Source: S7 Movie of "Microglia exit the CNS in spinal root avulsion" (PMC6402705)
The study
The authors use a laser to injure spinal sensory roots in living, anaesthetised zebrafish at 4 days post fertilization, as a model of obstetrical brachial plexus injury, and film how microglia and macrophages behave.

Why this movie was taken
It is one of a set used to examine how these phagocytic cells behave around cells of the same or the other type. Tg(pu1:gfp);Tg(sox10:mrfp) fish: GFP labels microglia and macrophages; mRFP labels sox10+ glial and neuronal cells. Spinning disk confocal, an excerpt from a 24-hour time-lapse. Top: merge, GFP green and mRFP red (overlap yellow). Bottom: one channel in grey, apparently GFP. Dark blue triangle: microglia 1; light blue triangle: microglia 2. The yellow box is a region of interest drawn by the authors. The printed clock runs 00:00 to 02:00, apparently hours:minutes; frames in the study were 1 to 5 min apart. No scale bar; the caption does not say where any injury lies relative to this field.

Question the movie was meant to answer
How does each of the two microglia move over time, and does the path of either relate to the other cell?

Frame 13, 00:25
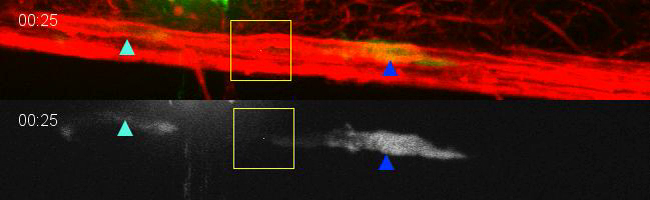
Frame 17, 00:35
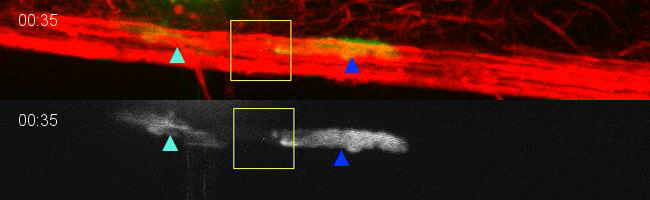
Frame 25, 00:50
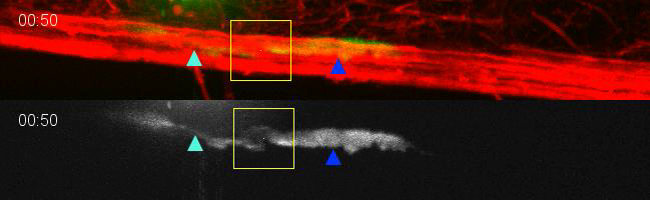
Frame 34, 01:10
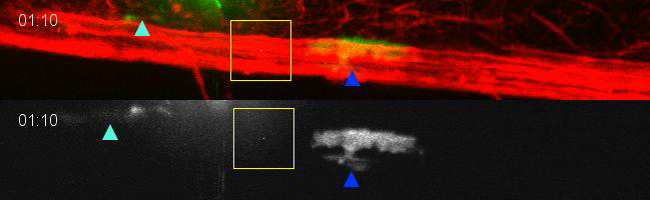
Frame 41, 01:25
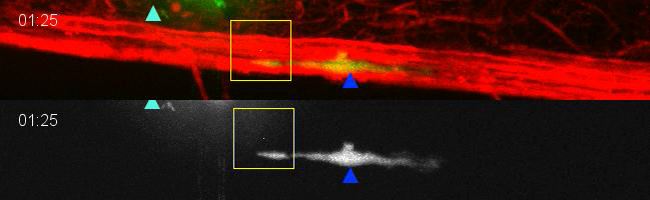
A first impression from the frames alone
Both microglia withdraw their fronts within minutes of apparent contact, as in contact inhibition of locomotion. Seen: slender processes meet or overlap in the box at 00:45-00:50; by 00:55 both are shorter and a gap has reopened, and by 01:05-01:10 neither cell occupies the box. The near-simultaneous retraction of two cells that had approached from opposite sides is the best evidence here that one path depends on the other. Known: contact inhibition of locomotion occurs in haemocytes and neural crest, and microglia are often described as keeping separate territories. Inference: brief tip contact may be enough to keep microglia spaced along a tract. This is one encounter in one shared label.

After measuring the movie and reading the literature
Two microglia touch, then both pull back
In one filmed meeting, two microglia in a zebrafish spinal cord appear to touch tips and then both shorten, which is what the paper made the film to show; the film alone cannot tell whether touch was the cause, because one of them later pulls out of the same spot with no partner in view.

The decisive test is missing. One encounter, in one label, cannot show that touch caused withdrawal, and the only control inside this movie came out against touch being necessary: at 01:20-01:25 microglia 1 pushed a process back into the same box with its partner no longer visible nearby, and lost it by 01:30, at about 18 px/min against 2.3 px/min after the contact.

What is seen is real. In 1 of 1 encounter, GFP joins the two cells only at 00:45 and 00:50: the weakest point between them is 23 and 32 grey levels, against 1-4 at the 23 other time points. Both tips then shorten; a gap is open at 00:55, though microglia 1 leaves the box only around 01:00-01:05. Microglia 1 does not fade as it shortens. Microglia 2 dims and leaves under haze, so its path is less certain. There are 25 distinct images 5 min apart, so near-simultaneous means within one interval.

Other measurements pull both ways. Against a contact cause, microglia 1's body slowed before contact and stayed 35-40 min afterwards. In S6, 4 of 4 inspected turns of one microglia, and one turn in S8, had no visible GFP-positive partner at the front. For a contact cause, after a tip had advanced in S6, 0 of 9 windows showed a withdrawal as large as the one here; but those windows overlap, come from one cell, and rest on half the time points. Without that condition the figure is 12 of 74.

The source paper reports the event and the claim. The S7 caption says both cells change direction after contact, Fig 4A appears to show this encounter, Fig 4C gives 83.33%, and S16B plots distance from contact. S21C draws contact-dependent repulsion for microglia and macrophages. In the parts read I found no turning baseline without contact. The spacing idea is also in print, from mouse retina. In fly haemocytes, retraction after collision is faster than free retraction; here the lone one was faster.

Judgement: apparent contact and withdrawal confirmed; contact cause about 50% for this encounter; contact inhibition and spacing untested; nothing new. What remains is a modest question: how often do these microglia turn with nobody there?

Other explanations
1. Ordinary extend-and-retract exploration with coincidental overlap, about 33%. For: the lone withdrawal here; S6 turns near frames 222, 260, 308 and 466 (4 of 4 turns checked by eye) and the S8 turn at 00:30 show no visible GFP-positive partner at the cell's front. S17B also plots one microglial projection extending and retracting repeatedly within an hour. Against: two cells withdrew together; 0 of 9 matched S6 windows. Partners outside the imaged field or depth cannot be excluded.
2. A shared local cue or feature of the tract stopping each cell independently, about 13%. For: microglia 1 slowed before touching, and 2 of 2 of its visits to the box ended in withdrawal. Against: no cue is visible; only one site filmed.
3. Depth overlap, focus or display effect as the whole explanation, about 4%. For: one shared label, flattened image, microglia 2 dims under haze. Against: microglia 1 stays bright while its tip shortens (summed signal 228,569 at 00:45, 211,424 at 01:05). Touching at different depths remains possible within rival 1.
4. Stage drift: rejected; the tract stays fixed and the cells move in opposite directions.

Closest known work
Nearest: PMC6402705 (source, opened): same cells, event and claim; it says directional change or repulsion where the reader says contact inhibition of locomotion. Nothing of the finding is left as new except that label.
PMC8608893 (opened, passages): mouse retina explants, 2021. Microglia approach and move away; the model favours direct contact repulsion for spacing. Covers the spacing idea; differs in species, tissue and ramified cells. It says contact repulsion had not been reported in microglia.
PMC4398973 (opened, passages): fly haemocytes; colliding partners retract together at 2-3 times free-cell speed. Same kind of event with a proper baseline. Here the lone withdrawal was the faster one, opposite to that pattern, from one event at 5 min sampling.
PMC4553390 (opened, passages): zebrafish spinal microglia are motile and non-overlapping without injury; no contact-retraction analysis in the passages read.
PMC4761371 (abstract only, not opened): review of contact inhibition of locomotion.

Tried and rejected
First segmentation split cells at the box edges; replaced. S6 cell segmentation was usable at only 107 of 222 time points, in short runs, so matched windows are few. Its left and right tips differ strongly (1 of 37 and 11 of 37 large withdrawals), because whole-cell travel counts as tip withdrawal. S6 and S8 turns follow the authors' hand-placed triangles; of 8 S6 turns detected the first (frame 2) is a start artefact, and 4 were inspected. S4 too coarse to score contacts. S10 viewed as 16 sampled frames, not tracked. No micrometre speeds: no scale bar.

